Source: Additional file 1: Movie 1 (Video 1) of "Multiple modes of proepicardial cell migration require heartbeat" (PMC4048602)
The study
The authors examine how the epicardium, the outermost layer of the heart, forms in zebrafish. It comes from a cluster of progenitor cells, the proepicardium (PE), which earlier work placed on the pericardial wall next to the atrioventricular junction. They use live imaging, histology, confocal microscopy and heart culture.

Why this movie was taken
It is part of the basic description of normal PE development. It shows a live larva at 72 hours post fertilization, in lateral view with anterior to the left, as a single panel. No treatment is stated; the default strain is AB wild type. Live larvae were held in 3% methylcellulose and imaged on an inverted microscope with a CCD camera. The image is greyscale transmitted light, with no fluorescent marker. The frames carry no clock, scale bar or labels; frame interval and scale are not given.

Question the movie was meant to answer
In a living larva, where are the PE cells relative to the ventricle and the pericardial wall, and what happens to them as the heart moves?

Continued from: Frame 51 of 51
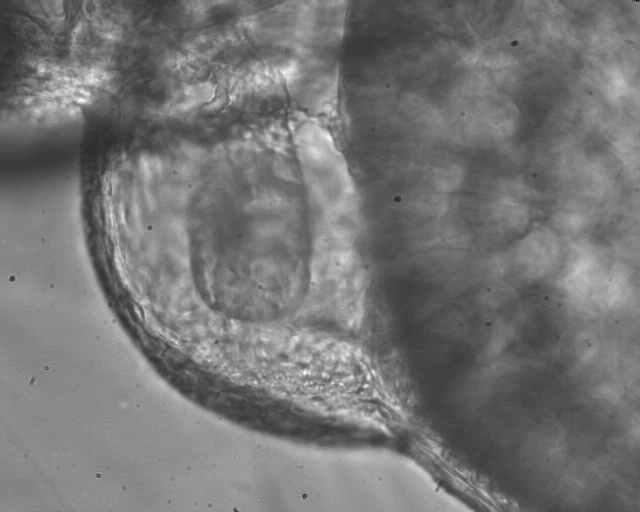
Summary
The beating ventricle carries its surface past proepicardial (PE) candidate cells that stay anchored to the pericardial wall, so contraction changes the distance a PE cell would have to bridge. The ventricle starts well filled (frame 1). Through systole its apex draws dorsally, fastest in frames 3-11 and then ever more slowly, with apparently thickening myocardium (frames 3-31). At first the anterior wall moves inward while the lower posterior wall swings toward the yolk (frames 1-9). The posterior wall then withdraws and widens the fluid pocket (frames 11-24), and the neck moves away from the yolk-side wall (frames 15-24). Shortening nearly stops by frame 31. Around frame 37, the apical half begins to relax while the region below the neck draws in. The apex descends (frames 40-49), and the narrow upper part opens abruptly at the end (frame 51). The movie stops during filling: by frame 51 the apex has regained a little under half of its systolic excursion, so a whole beat is not shown. Real durations are unknown because no frame interval is given.

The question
The movie answers this partly. The candidate PE cells lie on the yolk-side pericardial wall, beside the upper posterior ventricle at the dorsal end of the fluid pocket (frames 1, 9, 20, 40 and 51). They do not measurably follow the beat. A rounded profile between them and the neck moves with the neck and is drawn out as the gap widens (frames 9-24), then remains as a thin line (frames 31-51). Deformable tissue therefore probably joins wall and heart here. It may be a PE bridge, but the line also forms the dorsal edge of the fluid pocket, so it could be pericardial lining; depth overlap and a stationary speck close by add doubt. No cell is clearly seen to detach, float free or transfer, although release into the fluid is the main route reported in zebrafish (PMC4050495). The movie does not establish PE identity, adhesion or the exact position of the AV junction.

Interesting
1. The rounded profile beside the candidate PE cells travels and stretches with the withdrawing ventricle while the cells stay fixed (frames 9-24). It could be a PE protrusion pulled with each beat, giving cells a direct route to the myocardium, or simply dorsal pericardial lining. I am fairly confident that it is mechanically linked to the neck, much less so that it is a PE cell. High-speed light-sheet imaging of a tcf21 or wt1 reporter with labelled myocardium, then laser cutting, would test this.

2. The region below the neck stays narrow while the apical half expands, and opens last, as filling speeds up (frames 37-51). This could reflect late relaxation near the outflow, passive narrowing followed by a late atrial push, or both. The shape change is clear but its cause is not. Simultaneous calcium imaging and blood-cell tracking would separate them.

3. Out-of-focus dark structures shuttle along the fluid pocket: patches rise early in systole (frames 1-7) and move back down late in filling (frames 43-51), and a separate dark body approaches the lower posterior ventricle and later blends with an arching outline (frames 24-40). They are probably atrium or AV-junction wall; an attached PE cluster is less likely. Three-dimensional imaging with atrial and PE reporters would decide, and would show whether a second site supplies epicardial cells.

